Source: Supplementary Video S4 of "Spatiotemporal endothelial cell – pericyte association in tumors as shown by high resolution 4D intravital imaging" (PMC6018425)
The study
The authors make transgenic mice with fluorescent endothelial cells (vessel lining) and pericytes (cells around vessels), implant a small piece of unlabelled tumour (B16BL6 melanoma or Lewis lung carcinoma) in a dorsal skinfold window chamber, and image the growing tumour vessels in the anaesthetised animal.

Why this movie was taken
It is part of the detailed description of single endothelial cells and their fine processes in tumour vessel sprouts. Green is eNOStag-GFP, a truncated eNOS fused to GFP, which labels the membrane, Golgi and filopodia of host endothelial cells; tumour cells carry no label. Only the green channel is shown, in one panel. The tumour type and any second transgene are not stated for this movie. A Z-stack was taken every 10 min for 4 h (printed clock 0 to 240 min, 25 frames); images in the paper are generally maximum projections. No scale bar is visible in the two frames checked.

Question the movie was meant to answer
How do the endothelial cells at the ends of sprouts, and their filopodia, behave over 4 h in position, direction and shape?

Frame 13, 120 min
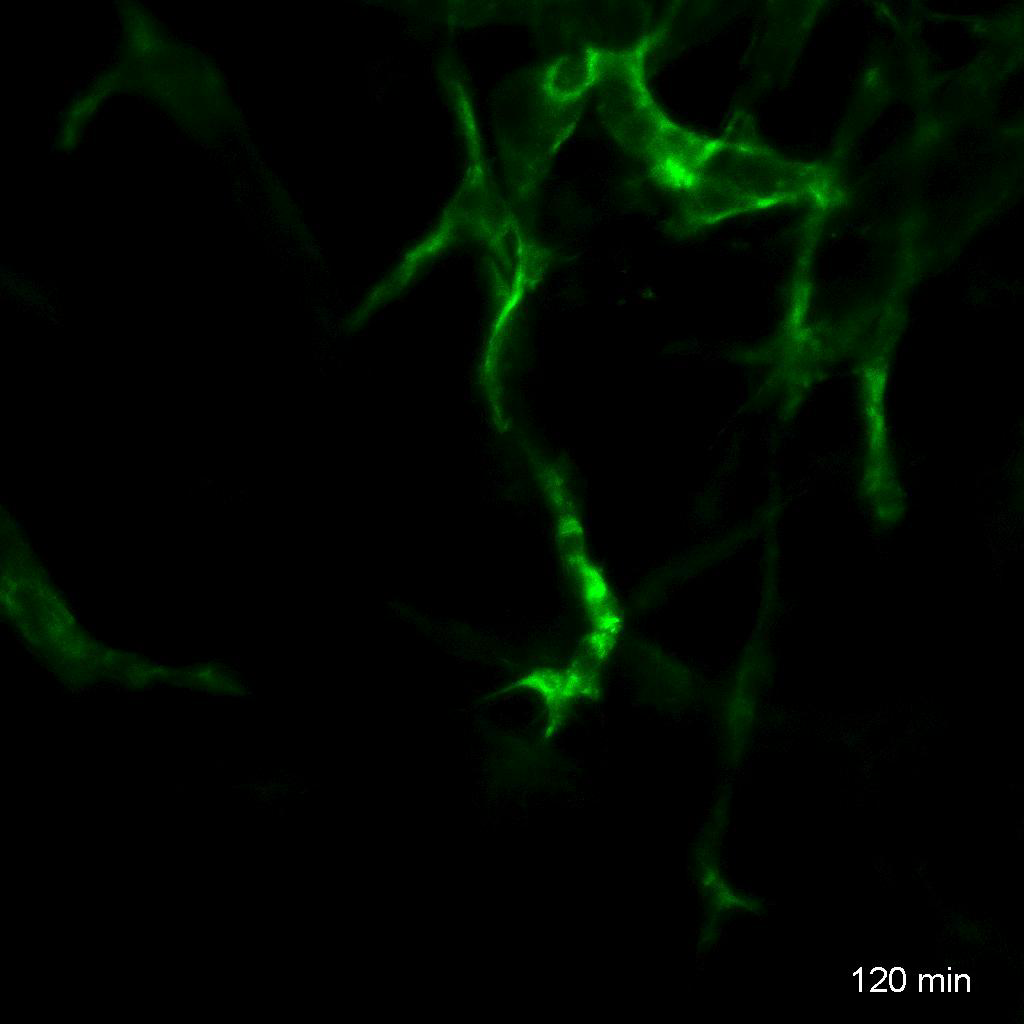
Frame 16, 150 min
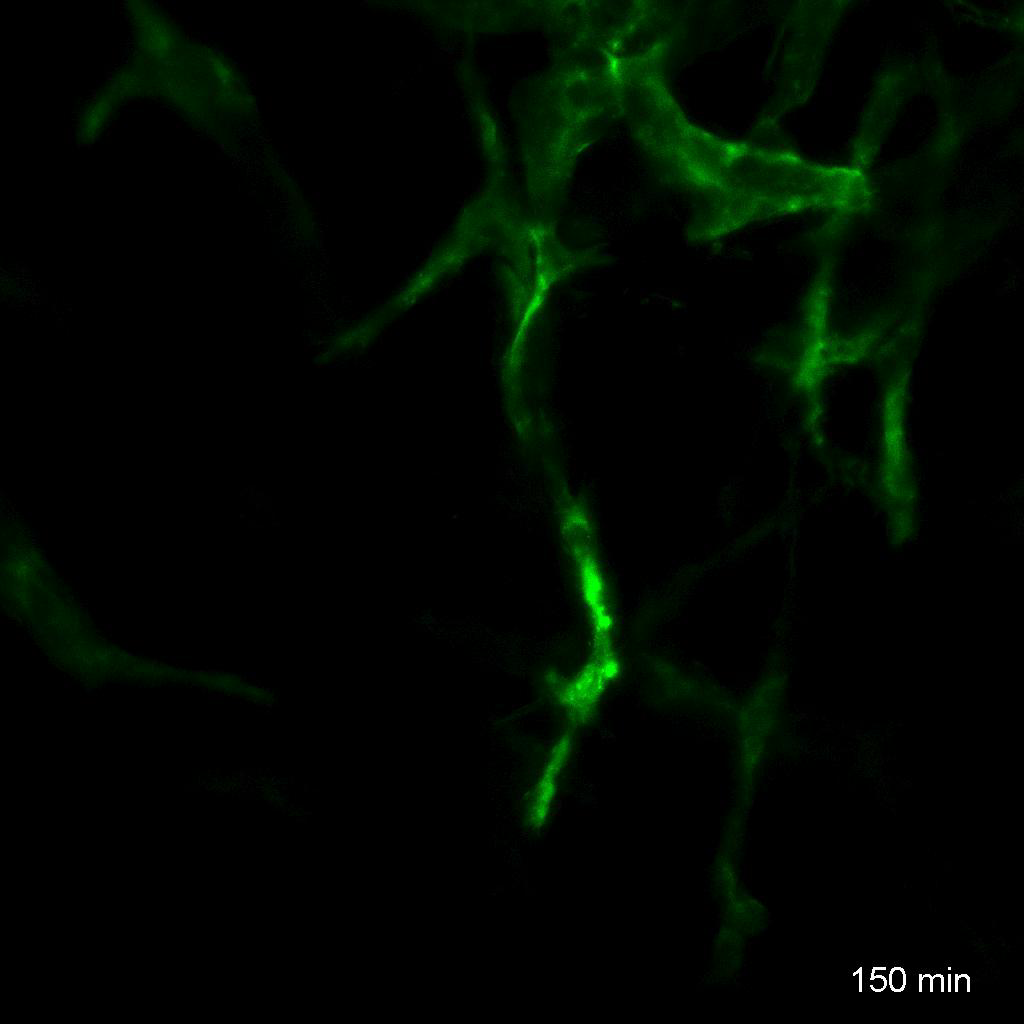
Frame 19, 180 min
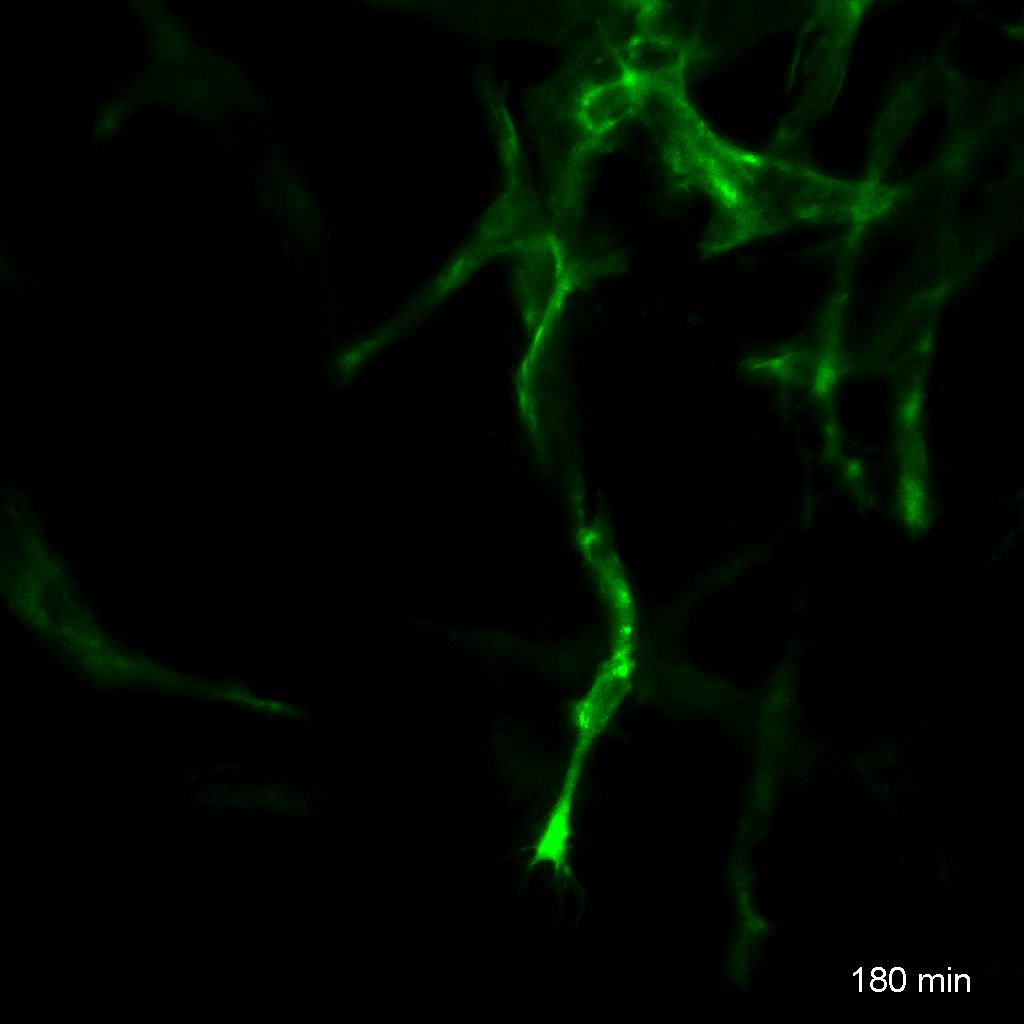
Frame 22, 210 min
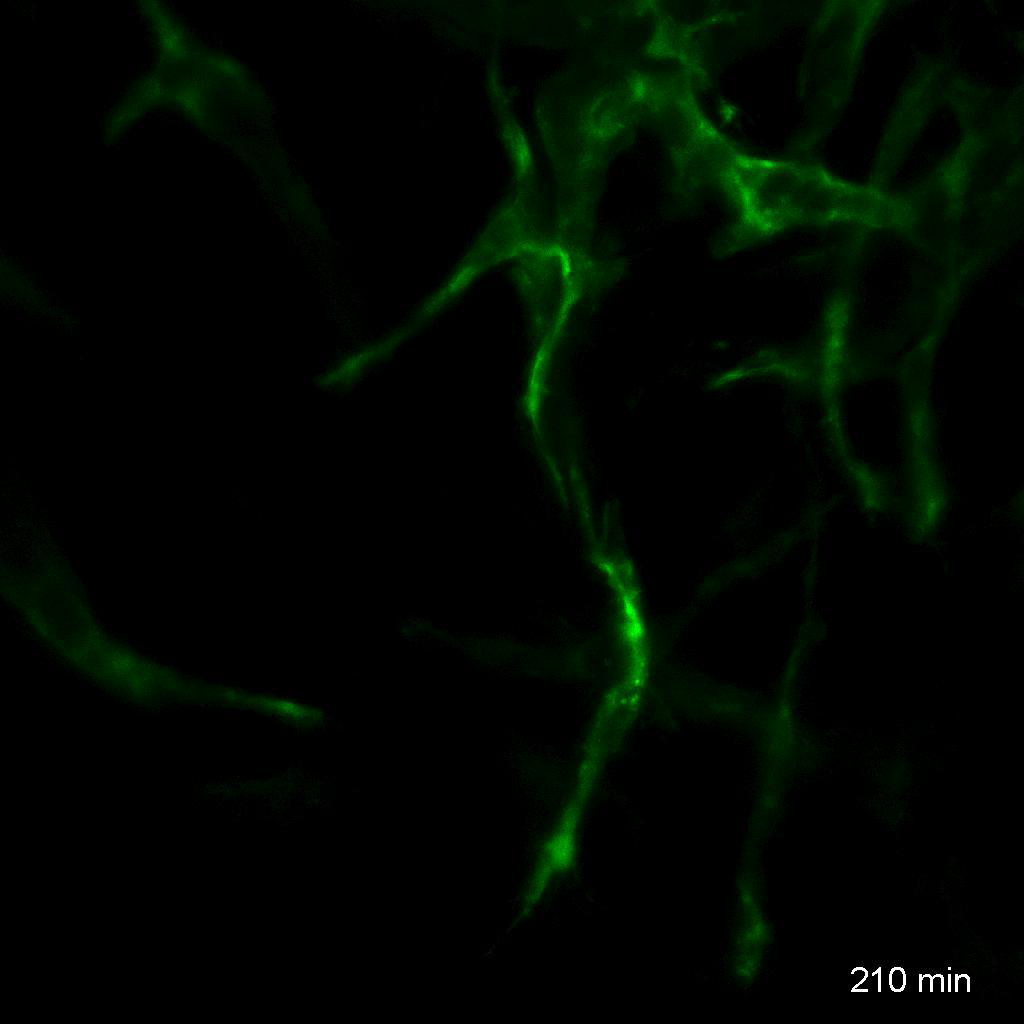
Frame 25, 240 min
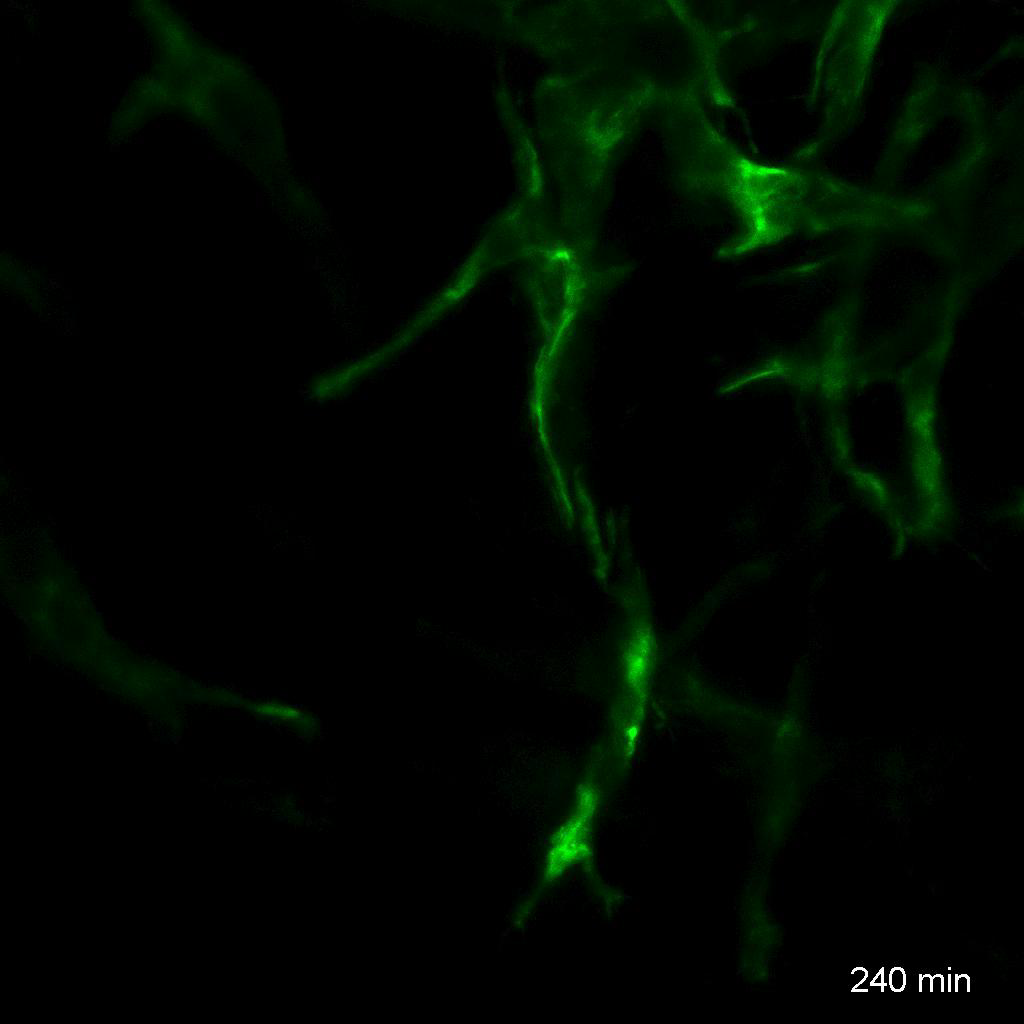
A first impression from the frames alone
Leader cell keeps several finger-like processes pointing back into its follower while its body moves forward. Seen: from about 180-190 min the tip cell's rear splits into slim, parallel, backward-pointing fingers, and the lengthening stalk process slides alongside them until the two interdigitate by 240 min. This coincides with forward movement of the cell contents. At 0-60 min the two ends looked separated by a dark gap. Established: cultured endothelial cells migrating collectively can form VE-cadherin-rich fingers from a leader's rear that are engulfed by the follower and carry direction. Inference: these may be an in vivo tumour counterpart that couples follower to leader. They could equally be retraction fibres, or two parts of one cell.

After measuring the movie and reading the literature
Tip cell's forked tail overlaps the cell behind
In one filmed tumour vessel sprout, the forked rear of the leading cell seems to lag behind its advancing body while the process behind it slides forward alongside, turning a small gap into an overlap of roughly 9-15 micrometres; whether the prongs are the cadherin-lined fingers known from cell culture could not be tested.

What cannot be tested comes first. The movie has one colour, no depth and no cadherin label, so it cannot say which cell owns each streak, whether they touch, or whether they guide the follower. It shows one sprout in one animal; a second tip-stalk link in the field lacks the pattern, and the other three movies have no time axis.

A growing sprout must keep its leading cell attached to the cell behind while both move. At this meeting point, slim parallel streaks are present in 9 of 9 frames from 160 to 240 min, with three to four in cross-sections late on. They are also printed, unmarked, in Fig. 4A. The first reader's onset is too late: a blunter fork is visible in five frames at 10-20 and 60-80 min.

After removing local drift, the web between the prongs and the stalk edge advance at about 8.5 um/h, while the prong tips move at 4.6 and 6.4 um/h, with separate error ranges. The prongs thus lengthen late because the body leaves their tips. The stalk edge starts 1-4 um short of the left prong's tip and overlaps it by about 9 um at 200-230 min; 15 um is reached only in the last frame. The rise is uneven, with a dip at 170 min, and the right prong shortened before it lengthened. These landmarks were read by eye; an automatic count of side-by-side ridges rises too, from 2-5 to 17-24 um at a middle threshold, though the early values depend on that threshold.

The best account, at about even odds, is a forked trailing edge drawn out as tip and stalk slide along each other. Known zebrafish endothelial cells lengthen their junctions by moving over one another. Against it, the left streak connects better to the stalk in 3 of 15 frames, including the last two, so a stalk process or folds of one continuous tube remain possible.

Cadherin fingers, which extend as junction tubes from leader into follower, cannot be established. At 160-190 min the upper part of the clearest prong is separated from its neighbour by near-background signal in 4 of 9 late frames, which speaks against wrapping then; from 200 min the valley fills, so later contact is not excluded.

The paper uses the movie for tip-cell direction and, in the passages searched, does not discuss the rear. What is left as new is one filmed forked tumour tip-cell rear. Two-colour mosaic labelling or the original Z-stack would decide ownership.

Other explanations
1. Engulfed cadherin fingers that couple follower to leader: about 0.1. For: right place and direction, during advance; from 200 min the valley beside the right prong is 4-13 grey levels, no longer background, so later contact or wrapping is not excluded. The left streak lies inside the stalk outline. Against: at 160, 170, 180 and 190 min (4 of 9 late frames) the upper part of the right prong is separated from its left neighbour by a valley of 0-3 grey levels, so that part was not enclosed by labelled cell then; prongs are 2-3.5 um wide and last 80 min. No cadherin is labelled; 10-min sampling is coarse compared with 30-60 s used for cultured fingers.
2. Edges or folds of one continuous thin tube, or one cell: about 0.25. For: dim band across the early gap; membrane label; changing connectivity. Against: ends slide at different speeds.
3. Retraction fibres alone: about 0.08. For: tips lag. Against: wide, tips still advance.
4. Superposition at different depths without contact: about 0.05; no Z data.
5. Noise, drift or compression: below 0.02; 9 of 9 late frames, and visible in Fig. 4A.

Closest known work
Nearest opened: PMC6119192, zebrafish junction-based lamellipodia; endothelial cells move over each other and the junction elongates over hours. Same: sliding with growing overlap in vivo. Differs: fish, labelled junctions, protrusions at the forward pole. Left as new: a filmed forked rear at one mouse tumour tip cell, without junction label.
PMC13404086 (opened): cadherin fingers are tubular junctions from leader into follower, mainly in culture, similar-looking junctions in a zebrafish vein; nanoscale and cadherin-defined.
PMC8110786 (opened): PACSIN2 at asymmetric junctions, mouse retina knockout; no filmed rear fork in passages read.
PMC5738342 (opened): interrupted VE-cadherin and lamellipodia at tip/stalk poles, fixed mouse retina.
PMC6045577 (passages): 4 h intravital mouse cornea, front filopodia.
PMC8517006 (passages): same group, 8 h tumour sprout movie not available to me; no rear fingers mentioned in passages found.
PMC6159904 (Hayer 2016): not readable, known only through a check.

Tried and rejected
Whole-field drift correction left up to about 15 px residual far from the sprout, so local correction was used. Ridge counting misses blunt early prongs and depends on prominence. Connectivity did not settle ownership: left streak 12 tip, 3 stalk; right prong 6 tip, 5 ties, 1 stalk. My earlier wording that the overlap reaches 15 um is narrowed: 9 um at 200-230 min, 15 um in one frame. Searches for tumour tip-cell rear fingers found none.

